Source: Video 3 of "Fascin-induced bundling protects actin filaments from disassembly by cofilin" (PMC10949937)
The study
The authors use purified proteins (rabbit skeletal muscle actin, human fascin-1, mouse cofilin-1), with no cells, to ask how crosslinking actin filaments into parallel bundles with fascin affects the action of cofilin, a filament disassembly factor.

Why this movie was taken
It is the microfluidics assay for small bundles. Filaments were grown from spectrin-actin seeds fixed at random positions on the glass and aligned by flow, then aged 15 min with 200 nM fascin so that close neighbours could bundle, mostly in pairs; filaments too far from others stay single and serve as the reference in the same chamber. The movie starts when 200 nM mCherry-cofilin-1 is added, with 0.15 µM actin (to maintain filament length) and 200 nM fascin. Yellow: Alexa488-actin (10% labelled). Blue: mCherry-cofilin-1. Fascin is not assigned an image colour. Single panel, epifluorescence, one image every 10 s; printed clock 0 to 1480 s. Scale bar 20 µm.

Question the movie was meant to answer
What happens over time to bundled and single actin filaments exposed to cofilin, and where and when does cofilin signal appear on them?

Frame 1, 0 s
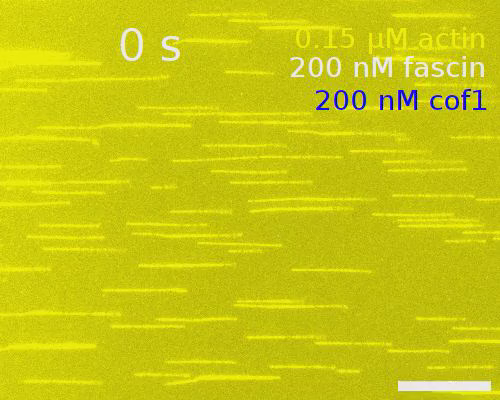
The system is a purified cytoskeletal network in which each actin filament is held at its pointed end by a spectrin-actin seed, leaving its barbed end free downstream in the flow. Fascin crosslinks neighbouring filaments of the same polarity, and this geometry gives them all the same polarity. After 15 minutes of ageing, most subunits should have hydrolysed ATP and released phosphate, leaving the ADP-actin that cofilin prefers. The 0.15 µM actin in solution roughly balances loss at the barbed ends, so later shortening should mainly reflect cofilin.

In other work, cofilin binds cooperatively, building domains that locally change the filament's helical twist, and filaments tend to break at the boundaries between bare and decorated segments. Fascin could hinder binding, hold fragments together, or resist the twist and so promote breakage; comparing bundles with single filaments in one chamber tests this.

At 0 s the filaments are intact and undecorated. Most run as continuous, flow-aligned lines roughly 10 to 25 µm long, with no mCherry-cofilin domains detectable. Some are brighter along part of their length, probably where two filaments overlap in a bundle, while dimmer, isolated ones are probably single. Intensity alone does not settle this, because illumination is uneven.

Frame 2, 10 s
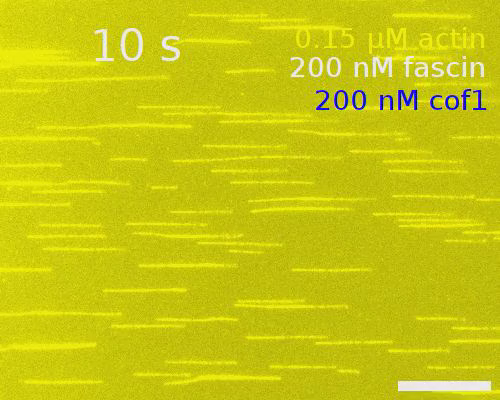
The network has not visibly changed in its first 10 s, probably because cofilin has not yet reached it. No filament or bundle has clearly severed or shortened, no mCherry-cofilin domain stands out, and the chamber shows no diffuse mCherry signal of the kind free cofilin should give in epifluorescence, although display scaling could hide a weak one. In other work, starting a domain is the slow step once cofilin arrives, because a lone cofilin binds weakly and only cooperative contact with neighbours stabilises it. This quiet interval therefore says nothing yet about protection by fascin.

The filaments do sway slightly. One short, isolated filament near the top pivots by about half a micron at its downstream end while its upstream end stays put, as expected for a filament held by its seed and moved by thermal motion and flow. Barbed ends hold their positions within that motion, consistent with 0.15 µM actin balancing subunit loss, although 10 s is too short to test this well.

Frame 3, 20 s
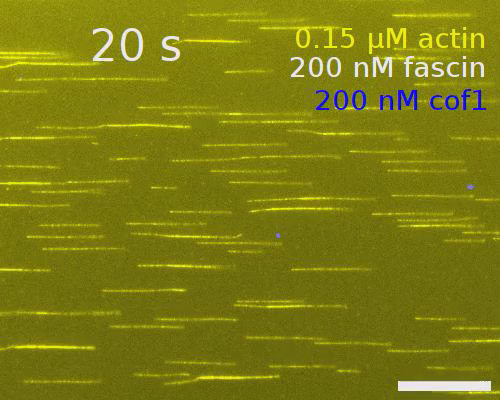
The solution around the filaments appears to be changing in this interval: the diffuse Alexa488-actin background falls sharply while the filaments keep their lengths. The flow has probably washed out a solution richer in labelled monomer and brought in the 0.15 µM actin mix, although an exposure or display change could also contribute. If so, cofilin may only now be arriving, and has not yet had time to act.

The first discrete mCherry-cofilin spots appear, but both lie beside filaments rather than on them. They are probably aggregates on the glass or passing by, not domains. No filament has clearly severed or shortened.

Against the lower background, bundling is easier to recognise. Near the bottom, a dim filament angles in to join a brighter, straight stretch, as expected where fascin zips two neighbours together downstream of separate seeds.

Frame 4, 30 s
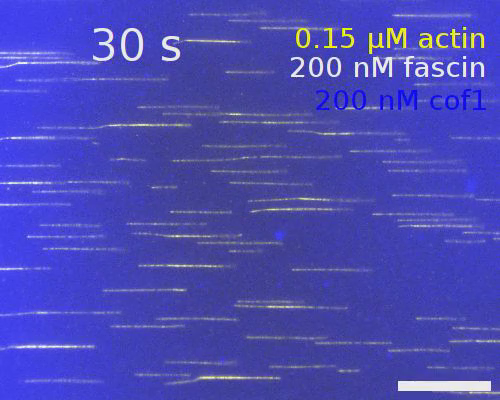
Cofilin now appears to reach the filaments: diffuse mCherry-cofilin signal rises across the whole chamber between 20 and 30 s, as expected when the flow replaces the solution. A display change could contribute, and the stronger signal toward the edges probably reflects optics rather than a real concentration gradient. The effective start of exposure is therefore probably here, and the quiet first 20 s say nothing about fascin or nucleation.

Bundles and single filaments keep their lengths and continuity, with no clear severing. Neither shows a convincing cofilin domain: their paler look comes from actin signal overlying free mCherry-cofilin. One faint spot coincides with a filament near the bottom but could be a chance overlap. The two earlier spots remain in place, so they are probably aggregates stuck to the glass rather than passing by. Sparse binding could be hidden under this background.

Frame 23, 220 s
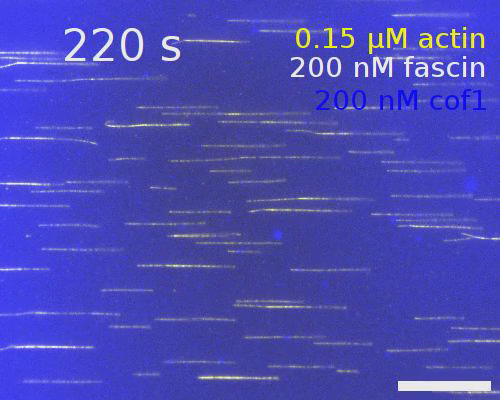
Cofilin has begun fragmenting the filaments, and single filaments bear most of the loss. The first cuts come within about 30 to 50 s of cofilin's arrival. Several isolated filaments have lost their downstream ends, some are cut back to short stubs at the seed, and a few have vanished. One loses about 7 µm within 30 s, far too fast for depolymerisation from the barbed end, so it was probably severed and the free piece carried off by flow.

Most bright bundled stretches persist. Where a single arm leads into a bundle, the arm breaks but the bundle stays, although its link to that arm's seed is gone. In one, the cut end remains attached and curls back with the flow, so fascin is probably holding the piece to its partner. That retention could hide cuts inside bundles, so persistence does not prove protection from severing.

mCherry-cofilin domains are nucleating and growing: spots lying on actin rise from about 2 at 50 s to 16 at 220 s, nearly all on dim filaments or single arms, and several have brightened steadily since about 100 s. Most decorated filaments are still whole, whereas the earliest cuts had no visible domain, which was probably too short or brief to see. Fascin still zips neighbours: one long filament now bends to meet a short one at its tip.

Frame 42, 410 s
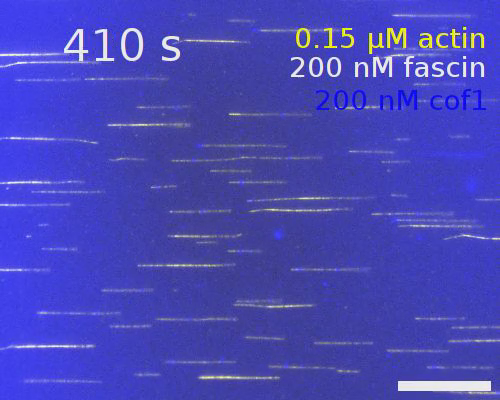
Cofilin keeps severing, and at some filaments the cause is now visible. On one, a small mCherry-cofilin spot marks a place near the downstream end by about 300 s, and by 350 s the filament ends there, about 4 µm shorter, with the spot gone too. At least three other domains leave with the downstream piece in the same way, so cuts fall at the domain's upstream, pointed-end edge, the side that severs faster in other work (PMC7961102). About 27 spots now lie on actin, still short, consistent with cuts interrupting domain growth.

Single filaments still bear most of the loss, many now reduced to seed-bound stubs. Several bright bundles persist. On the one with the curled end, the remaining seed-bound arm comes loose by 240 s and shifts downstream, so that its tip reaches the bundle again until 270 s. Fascin probably recaptured it. It is gone by 290 s and the curled end by 370 s. Bundling does not guarantee survival: one bright stretch and its dim upstream arm disappear together between 370 and 380 s. A cofilin spot sat near the arm's upstream end beforehand, probably marking where the last seed link was cut.

Fascin still zips neighbours: at the Y-shaped junction, the lower arm now bends up to join its partner near that partner's seed.

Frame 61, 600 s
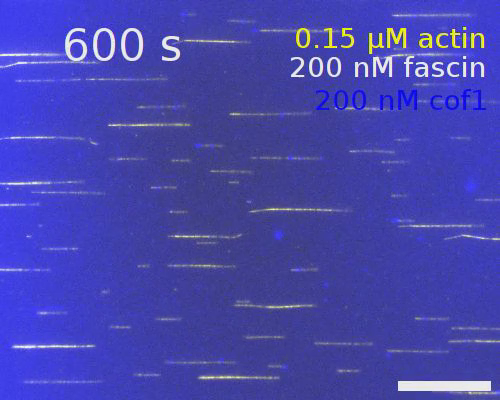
Cofilin keeps cutting mainly single filaments, and several show where. On most that carried a mCherry-cofilin domain, including ones cut at about 450, 510, 530 and 570 s, the domain leaves with the downstream piece, so the break lies at its upstream, pointed-end edge. One differs: a spot seen at 410 s still lies at the end of the surviving seed-bound piece at 600 s, consistent with severing at the domain's downstream boundary. Many more filaments are now stubs, each losing most of its length within tens of seconds.

The brightest bundles mostly persist with few visible cofilin spots, so fascin may be limiting domain nucleation or growth, although strong actin signal could mask weak binding. Two lose only their upstream single arms. In one, near the lower left, the cut arm curls back at about 570 s and is gone by 600 s, while the bundle stays.

Another bundle comes apart in steps. By 440 s its upstream arm, which carried a cofilin spot, is gone and the remainder dims, as if one partner had left. The remaining dim filament lasts until 570 s, then vanishes by 600 s. Fascin therefore does not always retain a cut partner.

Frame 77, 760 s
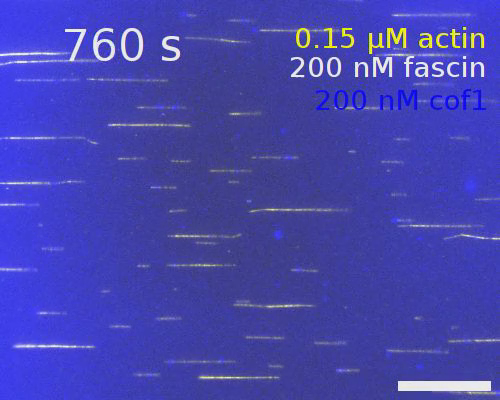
Cofilin is now also thinning a bundle, although single filaments still take most of the damage. A bundle near the top dims upstream to less than half its brightness and tilts between 690 and 700 s, keeping a brighter downstream stretch. Fascin is probably holding a fragment of the cut partner there.

Among singles, two long filaments vanish by 650 s. Another loses about 10 µm between 730 and 760 s, breaking well upstream of its earlier mCherry-cofilin spot, so some cuts come from sites not seen here. A neighbouring filament carried two close domains; at 650 s the downstream one leaves with the actin beyond it while the other stays near the new end, so this break again fits the lost domain's upstream, pointed-end edge.

Fresh cofilin spots appear on several surviving filaments, so domains are still nucleating. Faint ones now show on a few moderately bright bundles, which stay unbroken at those sites. Several of the brightest bundles remain full length with few visible spots, consistent with slower nucleation or growth under fascin.

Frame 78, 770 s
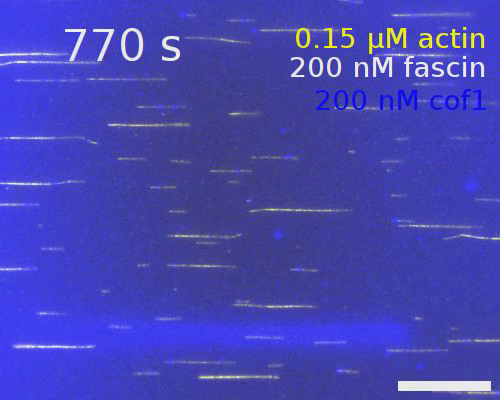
The filament network holds steady over these 10 s: no bundle or single filament is clearly severed, shortened or newly marked by a cofilin domain, and the small shifts look like sway in the flow. With cuts so far scattered over minutes, one quiet interval does not show that cofilin's severing has slowed.

The broad mCherry-cofilin band across the lower part of the chamber is not binding to actin. It lies along the flow axis, covers empty glass as well as filaments, and ends abruptly. It is probably a bright, out-of-focus cofilin aggregate smeared as the flow carried it past during the exposure. The two short filaments within it look paler because they are seen against that signal, but they keep their lengths and should not be read as suddenly decorated. The small cofilin spots on other filaments stay where they were, as expected for bound domains.

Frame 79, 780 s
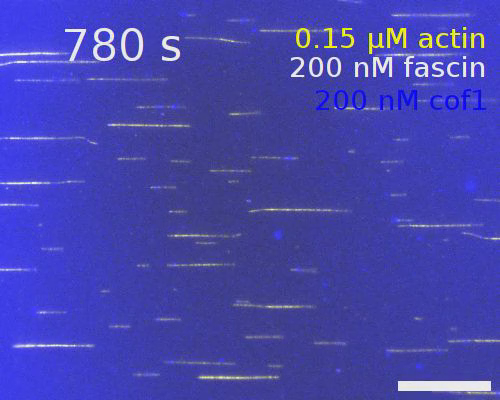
Cofilin severs two filaments in this interval, so the quiet at 770 s was only a gap between cuts. Near the bottom, a short filament with a mCherry-cofilin spot by its upstream end loses about 4 µm of actin downstream, while the spot stays in place. The cut was therefore at or just past the domain's downstream edge, unlike most earlier cuts, in which the domain left with the downstream piece.

At the right edge, cofilin cuts the bent arm leading into a bundle close to its seed. A tiny remnant remains there, and the rest of that filament, about 8 µm, leaves although roughly 5 µm of it lay zipped along its partner. The shared stretch drops to about half its brightness, as expected when one of two filaments goes, and the partner's own arm stays, held by its separate seed. Fascin therefore did not retain this cut filament. No clear cofilin domain marked the cut.

The broad mCherry-cofilin band is gone and both filaments within it are unchanged, supporting a passing aggregate rather than binding. Other bright bundles keep their lengths.

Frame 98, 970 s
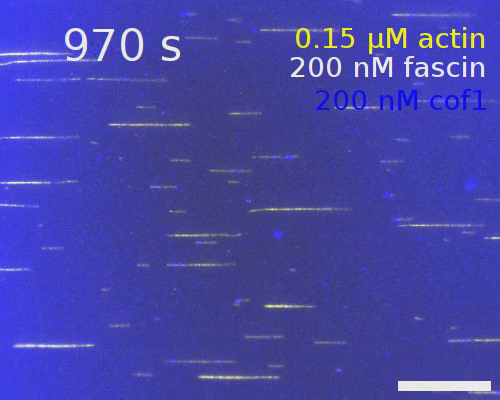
Cofilin continues to clear single filaments while the brightest bundles stay nearly full length. Near the right edge, a growing mCherry-cofilin spot marks the upstream end of a short filament, and the actin downstream is gone by 910 s, so that cut was at the domain's downstream side. More often the domain is lost: one filament is cut in two steps, at about 800 and 930 s, each time ending at the upstream edge of a domain that leaves with the downstream piece. A third filament keeps its spot without breaking, so severing is stochastic.

At a central bundle near the bottom, cofilin cuts the dim upstream arm between 940 and 950 s. The cut arm curls back, and by 970 s it lies folded along the bundle, whose upstream part brightens by nearly half. Fascin is probably holding the severed filament to a partner still attached to its own seed.

The remaining right-edge arm breaks mid-length by 830 s, leaving an upstream piece anchored by its seed that straightens with the flow, while the bright stretch beyond it persists. A cofilin domain has become clear near the upstream end of another moderately bright bundle, which stays whole.

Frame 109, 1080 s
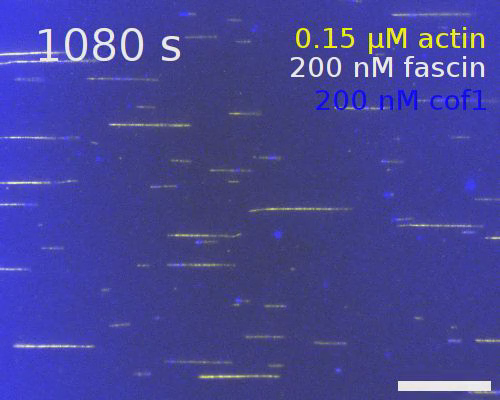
Cofilin now brings down one of the brightest bundles. Near the bottom, a stretch about 11 µm long keeps its length and brightness through 1000 s, yet by 1010 s only a dim upstream piece of about 4.5 µm is left, with about a single filament's brightness. Most of the bundle's actin therefore left together. Fascin may have kept the partners joined while cuts accumulated, until the last seed link failed. Alternatively, cofilin may have cut neighbouring filaments at nearby sites. No clear mCherry-cofilin domain marked this bundle beforehand, although a small spot sits at the new end just after the cut, so few visible spots does not reliably mean slow nucleation under fascin.

Other bright bundles persist, including one at the right edge whose dim upstream arm is cut, leaving a cofilin-marked seed-bound stub. Among probable singles, one near the upper left loses about 8 µm. Another, carrying two domains, breaks between them by 1060 s, losing the downstream one. Cofilin nucleation continues, with a fresh spot on a bright bundle near the right edge, while the domain already present on a moderately bright bundle keeps growing.

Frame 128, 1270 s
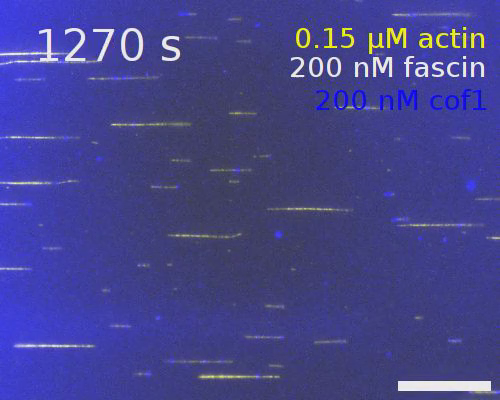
Cofilin now removes two more bundles along with several single filaments. In the moderately bright bundle, the mCherry-cofilin domain near its upstream end persists until 1150 s. By 1160 s only a stub of about 1 µm remains at the seed, with domain and downstream actin gone together. The break thus fits the domain's upstream, pointed-end edge, the faster-severing side in other work (PMC7961102), and took both partners at nearby sites or the last seed-linked one. The right-edge bundle also leaves, between 1190 and 1200 s.

Another filament loses its downstream end and most of its domain by 1120 s, keeping an upstream piece with a small cofilin spot at its tip.

Fascin retains part of the central bundle. By 1170 s its bent upstream arm is gone, together with one partner along about 4 µm of the adjoining bright stretch, but the bundle farther downstream keeps its full brightness. The rest of the cut filament is probably held by fascin to the partner that still has a seed. A cofilin spot now marks the bright bottom bundle, which remains unbroken, and one short filament keeps its domain throughout, so binding does not mean immediate severing.

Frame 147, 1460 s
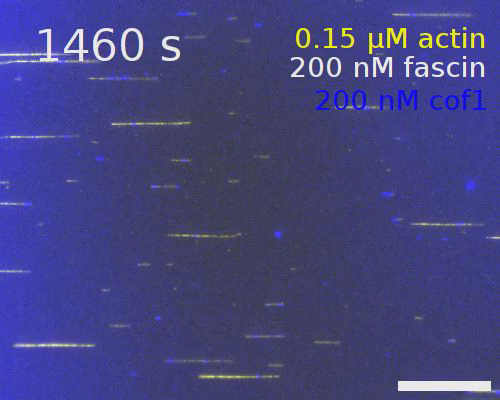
Cofilin now takes down two more long, probable bundles. A central one, about 18 µm long, disappears between 1380 and 1390 s. From about 1340 s a mCherry-cofilin domain marks its upstream end, on the one dim filament that still linked it to a seed. Cofilin therefore probably cut the last anchored partner, and everything fascin held to it left at once. At the left edge, cofilin marks the junction between a bright stretch and its thin, bent downstream part, and by 1430 s most of the bright actin has gone. A short upstream remnant stays, and a piece of about 3 µm stays in place downstream, probably because it has its own seed and fascin had zipped the bundle to it.

Fascin still retains another bundle, near the right edge, that loses about 3 µm of its upstream arm by 1300 s.

Cofilin removes one probable single, domain included, between 1330 and 1360 s, and cuts others to stubs or clears them by 1430 s. Fresh spots appear on three surviving bright stretches, while the bottom bundle keeps its spot unbroken. Fascin therefore does not exclude cofilin; it probably delays binding and holds cut pieces until links to seeds fail.

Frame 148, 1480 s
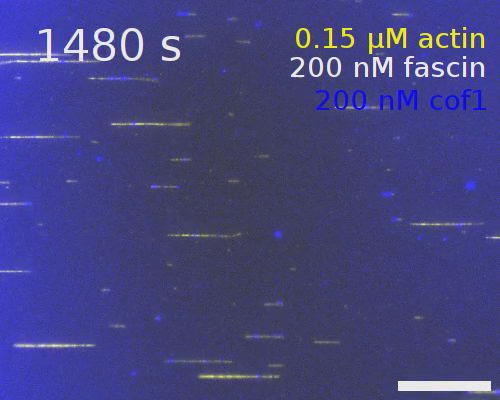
Cofilin is still taking bundles apart as the movie ends. At the top right, a probable bundle about 17 µm long loses roughly 13 µm within 20 s, leaving a seed-side piece of about 4 µm that keeps its brightness. The break lies at a mCherry-cofilin domain that has grown there since about 600 s, near its upstream, pointed-end edge, and most of the domain leaves with the downstream actin. The partners, if there are two at this site, were therefore probably severed close together at one decorated region.

In the upper-left bundle, the downstream end dims without shortening, but it has blurred and recovered in the same way several times before, so this is probably sway out of focus rather than a cut. Its cofilin spot stays in place. One short stub, probably single, also vanishes.

Most remaining bundles hold, including the bottom one, still unbroken at its spot. Over the whole movie, singles were mostly cut to stubs or cleared while several bundles lasted, so fascin probably slows fragmentation. Whether it does so through slower cofilin binding, slower severing or fragment retention needs domain counts.

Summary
Spectrin-actin seeds hold each filament's pointed end while the flow aligns it. Fascin joins neighbouring filaments of the same polarity, and cofilin binds and severs aged actin. Cofilin appears to reach the chamber by about 30 s, when filaments are intact and undecorated. By 220 s, several isolated filaments have lost downstream actin faster than barbed-end depolymerisation allows, implying severing. Through 760 s, cofilin leaves many probable singles as seed-bound stubs or clears them. mCherry-cofilin domains grow but mostly stay short. Where a domain can be followed to a cut, it usually leaves with the downstream piece (18 of 22 cases), so breaks favour its pointed-end edge, as in other work (PMC7961102).

Cofilin often cuts the single arms leading into bundles, while the bundled stretch stays attached, probably because fascin tethers it to a partner with its own seed. Retention is not universal: some cut partners leave (440 and 780 s). One bundle is lost by 380 s, but large bright ones fall mainly from about 1000 s, often abruptly. By 1480 s several bright bundles remain, some carrying cofilin. Fascin thus probably slows fragmentation without preventing cofilin binding or loss.

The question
The movie answers this largely for fragmentation. Of 51 dim stretches followed, 41 lost at least half their actin by 760 s, against 1 of 16 bright ones; by 1480 s, 4 dim and 8 bright stretches remained. Bundles are lost in large pieces (1010, 1160, 1200, 1390, 1430 and 1480 s). Cofilin spots lie on dim filaments and single arms from about 90 s, at 16 sites by 220 s, and on bright or moderately bright bundles from about 600 to 900 s, with more after 1000 s, at scattered sites including arms, interiors and one bundle junction. The earliest cuts have no visible domain beforehand.

The delay in bundle loss is clear, but its cause is not: bright actin can mask cofilin, bundle size is inferred from brightness, and fascin can hide cuts by retaining pieces. Nucleation, growth and severing rates need per-filament measurement.

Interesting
1. Several bright bundles lose most of their actin in one step (1010, 1160, 1390, 1480 s). In the last three, a cofilin domain marked the break beforehand. At 1390 s it sat on the only filament still linked to a seed, so loss of the last link explains that case; at 1160 and 1480 s cofilin may have cut partners at nearby sites, perhaps because one domain promotes another across fascin links. I am fairly sure of the losses, less sure of the cause. Faster imaging of two-colour partners would separate these.

2. One dim, probably single filament near the bottom remains about 14 µm long at 1480 s despite cofilin signal at its upstream end since about 100 s and a new interior domain from about 1200 s; a third spot, present from 30 s, may be a stuck aggregate. Another dim filament, near the upper left, carries decoration that spreads to about 5 µm without breaking there. Severing may be stochastic, or an unseen fascin-bound partner may hold them. Confidence is low; calibrated intensity and labelled fascin would test this.

3. Cut arms curl back while staying attached to their bundles. One does so from 120 s and is gone by 370 s; another folds down along its bundle at 970 s and brightens it. The fascin-bound end probably acts as an anchor, and the free arm may be cut again or zipped down. I am fairly confident of the anchoring. Washing fascin out after a cut should release the piece if fascin holds it.

